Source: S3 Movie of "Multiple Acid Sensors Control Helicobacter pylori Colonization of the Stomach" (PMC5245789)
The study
The authors film live, swimming H. pylori (strain PMSS1) while a micropipette releases a tiny, constant flow of a test solution, making a microscopic chemical gradient. They compare wild-type bacteria with mutants lacking one or two of the four chemoreceptors (TlpA, TlpB, TlpC, TlpD).

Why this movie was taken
It is part of a set testing double chemoreceptor mutants with hydrochloric acid. Left panel: wild type (WT). Right panel: ΔtlpAD, lacking both TlpA and TlpD. The pipette holds 100 mM HCl and comes into each field from the left; flow is about 0.37 picoliters per minute. The bacteria are in Brucella broth with 10% serum (about pH 6.7) on a stage heated to 37°C. Phase contrast, 32x objective, no fluorescent marker; recorded at 30 frames per second. The printed clock runs from -4.00 s to about 17.5 s; zero is when the needle is introduced. No scale bar is visible in the frames supplied.

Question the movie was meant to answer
How do the number, position and swimming of bacteria in each strain compare before and after the acid source is introduced?

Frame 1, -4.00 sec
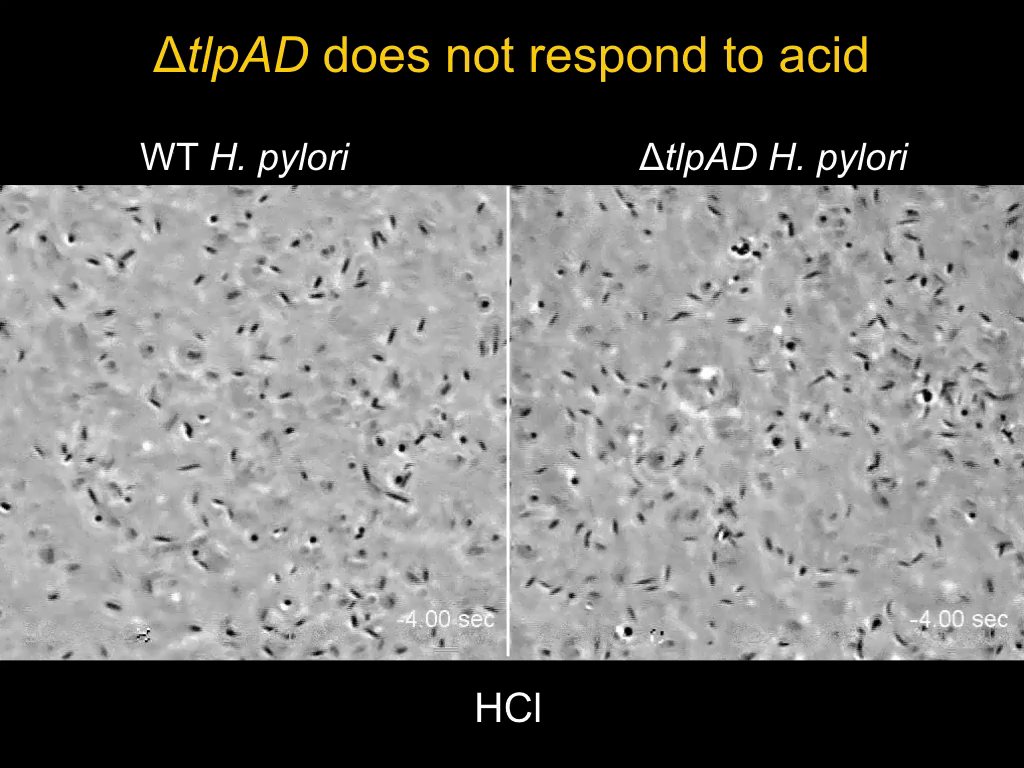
Each field holds free-swimming *H. pylori*, short helical rods driven through broth by a tuft of sheathed flagella at one pole. From other work, these cells navigate by biasing when they reverse. Chemoreceptors (TlpA, TlpB and TlpC in the inner membrane, TlpD in the cytoplasm) control the kinase CheA, which phosphorylates CheY, and CheY-P acts on the flagellar motors to promote reversals. Acid is a known repellent, which probably helps the bacterium leave the gastric lumen for the more neutral mucus near the epithelium. The coming HCl point source asks whether cells still detect and escape acid without TlpA and TlpD, when TlpB and TlpC remain.

Now, four seconds before the needle arrives, both strains are at baseline in near-neutral broth. Wild-type and ΔtlpAD cells are scattered throughout their fields at many orientations, with no cleared zone and no shared heading, as expected without a gradient. Rods lying in the focal plane look elongated, while compact dots are probably cells seen end-on or rounded coccoid forms. The mutant is at least as dense as wild type, with a few small clumps, so its starting population is ample. Combed, doubled outlines on many rods in both panels suggest motion during capture, but swimming must be judged from later frames.

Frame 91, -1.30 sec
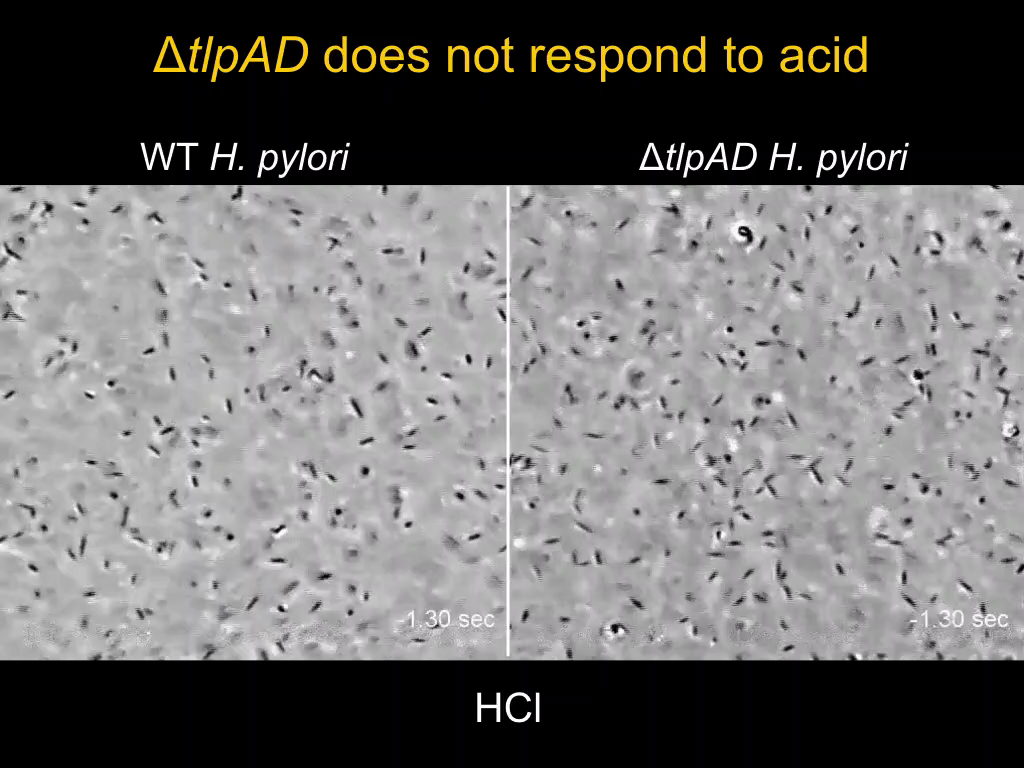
Both strains are swimming actively and without a shared direction, which sets the pre-acid baseline. In under three seconds, individual wild-type and ΔtlpAD rods have been thoroughly rearranged, with headings still mixed. In the mutant field, two dense clumps shift only slightly while the rods around them are replaced. Bulk flow would have carried clumps and rods together, so flagellar propulsion is the better explanation. The upper clump also changes outline, perhaps because attached cells are turning it.

The two strains swim about equally well: rods that can be followed for half a second move at a median of roughly 32 µm/s in wild type and 36 µm/s in ΔtlpAD. The mutant therefore keeps working motors, and a later failure to leave acid could not be put down simply to immotility. With no gradient to read, TlpB and TlpC in the mutant, and all four receptors in wild type, probably hold CheA near a steady basal activity, leaving cells to explore at random. Neither population visibly thins or gathers, as expected if entries and exits balance. Both strains reverse within these short tracks, a few times per ten seconds of swimming (about 30 reversals seen in each), with no clear difference. Fast turns that break a track are missed, so the true rates are probably higher.

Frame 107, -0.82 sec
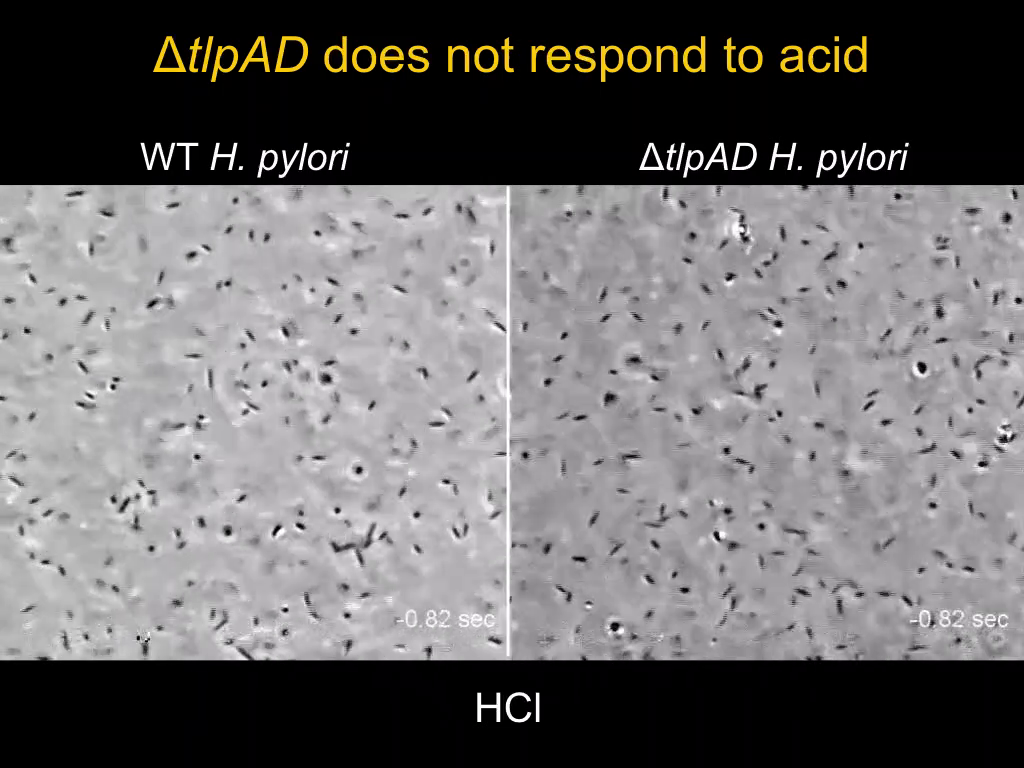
Both strains are still exploring at random, and half a second of swimming is enough to reshuffle almost every rod in each field. That pace fits the tens of micrometres per second reported for *H. pylori*, several body lengths in this interval. In the ΔtlpAD field the clumps move less than about a body length while rods around them are replaced, which again argues for propulsion rather than flow. The upper clump goes from dark to bright-cored, so it is probably tipping or passing through focus, and its earlier outline change need not mean that attached cells were turning it.

Headings stay mixed and neither strain clears the side where the needle will enter. Rods briefly bunch in the lower wild-type field, probably a chance crossing of paths. Small differences in visible cell number are best read as cells swimming in and out of the focal plane, a baseline noise that any later acid response must exceed.

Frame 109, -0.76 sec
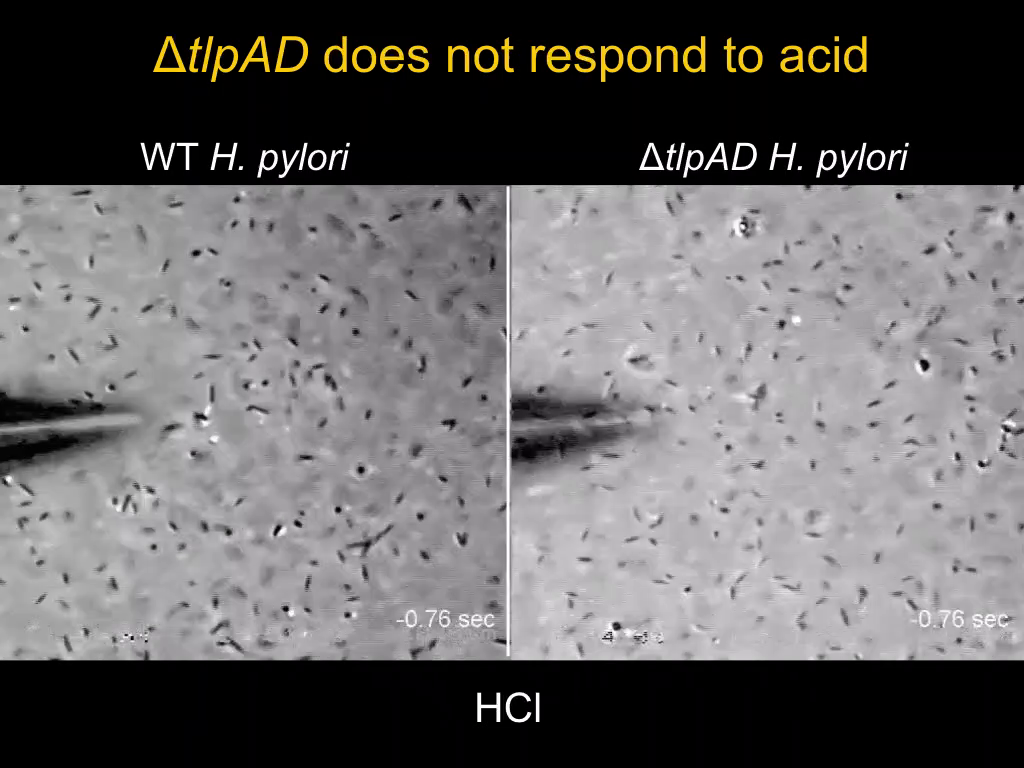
The acid source has now reached both populations, but neither has had time to respond. The pipette is visible at -0.76 sec, ahead of the clock's zero, so the undisturbed baseline effectively ends here. Wild-type and ΔtlpAD rods still lie around both tips with mixed headings, and no cleared zone has opened. Some mutant rods even overlap the blurred pipette outline, probably swimming at a different depth.

Over these 60 milliseconds the crossed rods and a V-shaped pair in the wild-type field, and the mutant clumps, stay nearly in place, so the pipette's arrival did not sweep the cells along. The paler mutant rods and altered background are best read as optics.

Protons probably spread from the tip mainly by diffusion, slowed by broth buffers. Receptor, CheA and CheY-P changes must then alter reversals; in *E. coli* that signalling takes a few tenths of a second. Cells near the tip should therefore show any escape first.

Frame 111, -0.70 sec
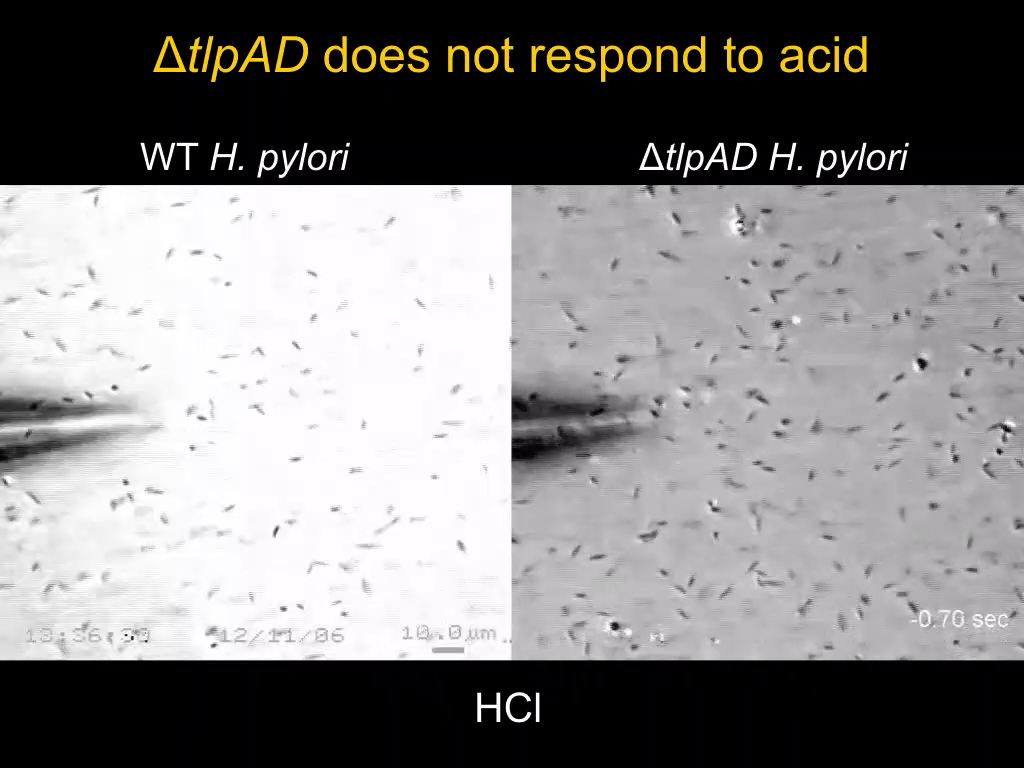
Neither population has begun an acid response: wild-type and ΔtlpAD rods still lie right beside the needle tips with mixed headings, and neither field has opened a cleared zone. The wild-type field seems suddenly emptier, but this is not escape, because the whole panel, including its clock, is washed out by overexposure and faint out-of-focus cells vanish everywhere rather than only near the tip.

The cells that can be matched, such as the crossed wild-type rods, have shifted by about a body length or less. The newly visible 10 µm bar makes that a few micrometres at most, compatible with ordinary swimming over 60 milliseconds. The wild-type V-shaped pair now shows one clear rod, so its partner either swam off or was lost in the glare.

The wild-type needle reaches slightly farther in, so it is probably still settling. Any proton gradient is therefore probably still forming, and the several mutant rods around their tip cannot yet be called acid-blind.

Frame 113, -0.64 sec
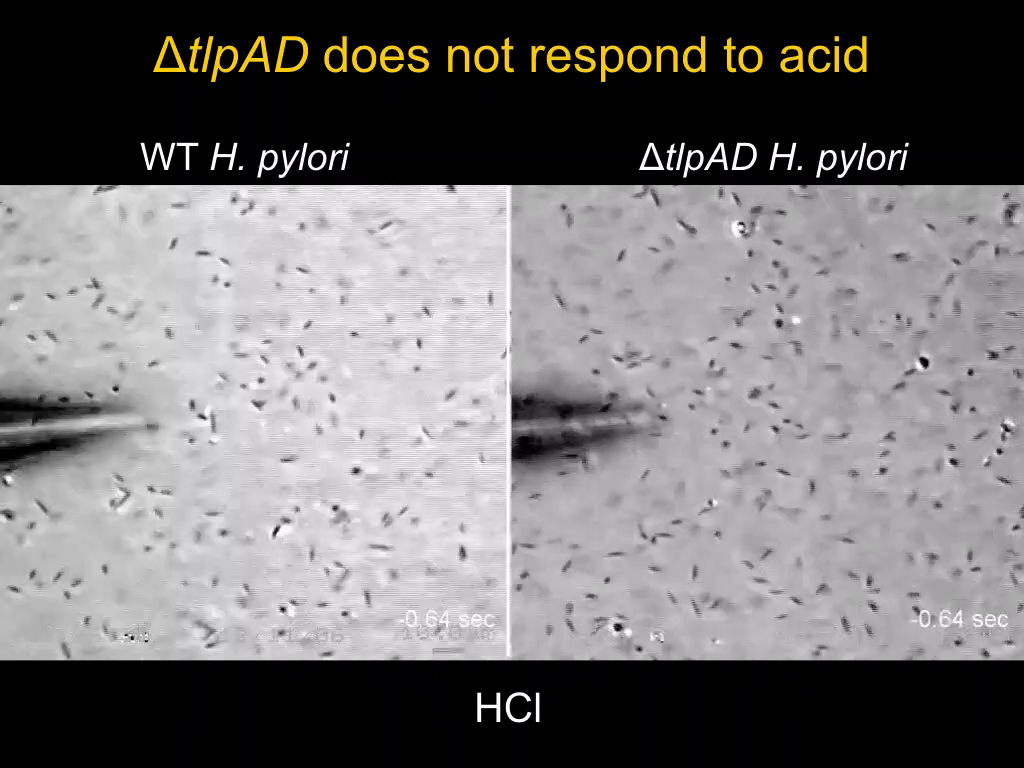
Wild-type cells have not fled the acid. As the exposure recovers, rods reappear across the whole field, including just ahead of the needle, which confirms that the apparent emptying at -0.70 sec was glare. One rod now lies almost at the wild-type tip, though it may have been hidden by glare before.

Motility still varies from cell to cell. A trio of wild-type rods above the needle has shifted by roughly 2–3 µm in 60 milliseconds, or a few tens of micrometres per second, typical of swimming *H. pylori*. By contrast, a dark rod in the lower field, a compact cell above the needle and a rod ahead of the tip barely move. These are probably pausing, stuck or non-motile, so their later persistence would not mean that wild type ignores acid.

ΔtlpAD cells also remain around their tip with mixed headings. Neither population has a cleared zone, so the strains cannot yet be told apart. The acid front and the receptor-to-motor signalling probably need more time.

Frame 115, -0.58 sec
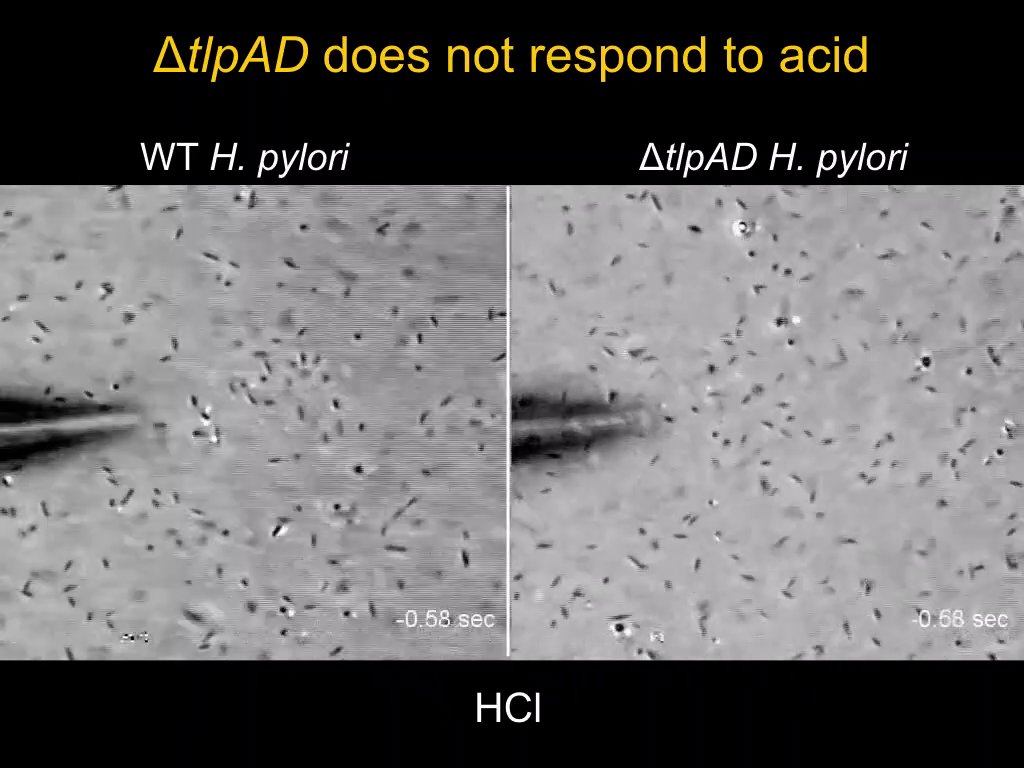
Wild-type cells are still swimming as they did at baseline, with no net drift away from the acid. A pair of rods above and ahead of the needle advances about 2 µm into the field, while a nearby rod apparently slides back toward the needle side. The rod at the tip also shifts about 2 µm outward, but that is ordinary swimming for one cell. It can't be called repulsion, especially as another rod comes into view just ahead of the tip.

The dark lower rod and the compact cell ahead of the needle again hold position, so they are probably stuck or non-motile. They rule out a strong jet, but 60 milliseconds is too short to reveal the slow background drift of a few micrometres per second that passive wild-type bodies already show before acid.

ΔtlpAD rods rearrange around nearly fixed clumps and remain beside their tip. Neither strain has a cleared zone. Probably too little acid has spread, or signalling has not yet changed reversals, so receptor loss cannot be judged yet.

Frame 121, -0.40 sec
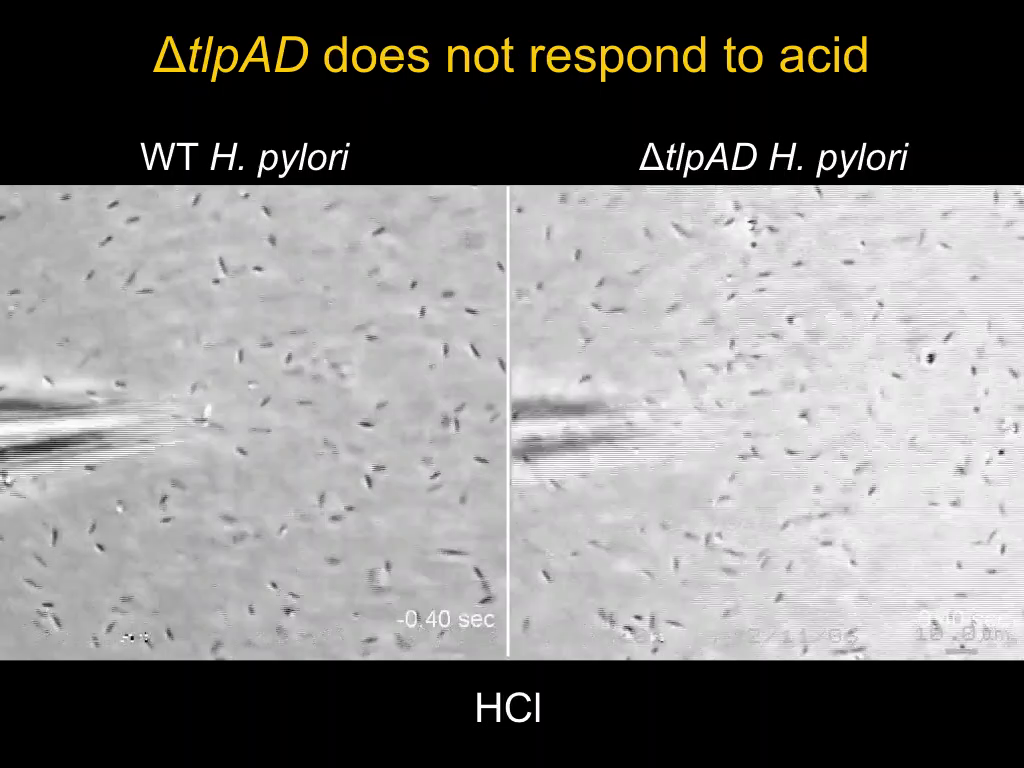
Neither strain shows acid escape yet. Wild-type rods near the needle have abruptly been replaced: the group above and ahead of it fades to blurred outlines while other rods sharpen across the field. Most of this happens within about 60 ms, when a swimmer at tens of micrometres per second covers only a few micrometres, so a focus change as the needle advances fits better than repulsion.

ΔtlpAD clumps also lose their bright rims or disappear, and glare hides faint cells, so the mutant's apparent thinning is not flight either. The dark wild-type rod in the lower field pales but stays within a micrometre or two of its old place, which supports my view that it is stuck or non-motile and argues against a cut in the recording.

A bright compact body ahead of the wild-type tip also stays nearly in place as the needle reaches toward it, arguing against a strong jet. Rods with mixed headings remain near both tips. Acid is probably still spreading, and focus must settle before the strains can be compared.

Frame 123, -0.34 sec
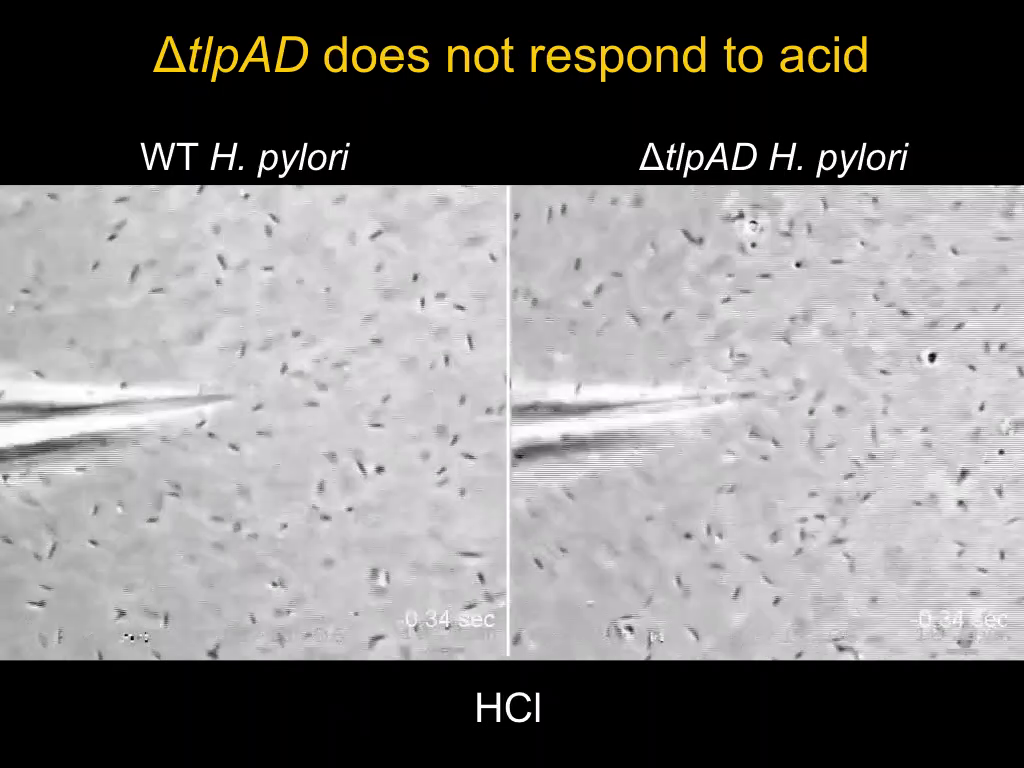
Both strains are still swimming without a common direction, but each needle tip is now sharp, so the acid source probably lies at nearly the depth of the cells we see. Later clearing around a tip should therefore be more meaningful. Matched wild-type rods have shifted by about a body length or less, some toward the needle side and some away, as expected from ordinary swimming rather than repulsion.

ΔtlpAD cells reappear across their field as glare fades, confirming that their apparent thinning was not flight. A rod lies at the mutant tip and several others sit just ahead, while the large dark body farther away stays fixed, again arguing against bulk flow. Fewer wild-type rods lie immediately ahead of their tip, but a gap this small could be chance.

The compact body near the wild-type tip is no longer distinguishable, covered or displaced by the needle, so it was weak evidence against a jet. Acid can diffuse a few micrometres within tens of milliseconds; altered reversals and net escape probably need longer.

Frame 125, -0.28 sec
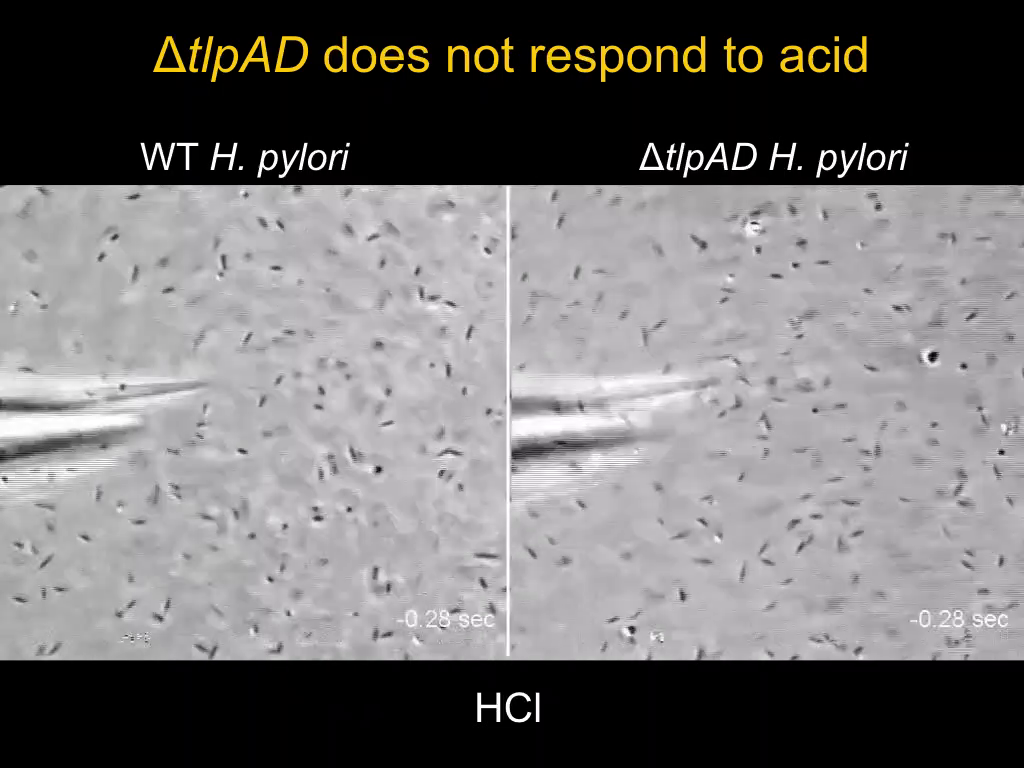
Neither strain is escaping yet, and the acid source itself is still moving. Both needles draw back by a body length or more in these 60 milliseconds, so my earlier suggestion that clearing around the tip could soon be read more confidently was premature. The moving source probably leaves the proton gradient unsteady.

ΔtlpAD cells swim in opposing directions. Two matched rods above and ahead of the tip move toward each other by about half a body length or more while a compact body between them stays put, and another rod moves back toward the needle side. The large dark body also holds position, so propulsion again explains this better than flow. Several mutant rods lie beside the tip, some perhaps uncovered as the needle withdrew.

Wild-type cells keep mixed headings, with one rod just below the tip. The small gap ahead of it was partly occupied by the needle, so it is not evidence of repulsion. Any receptor difference remains hidden.

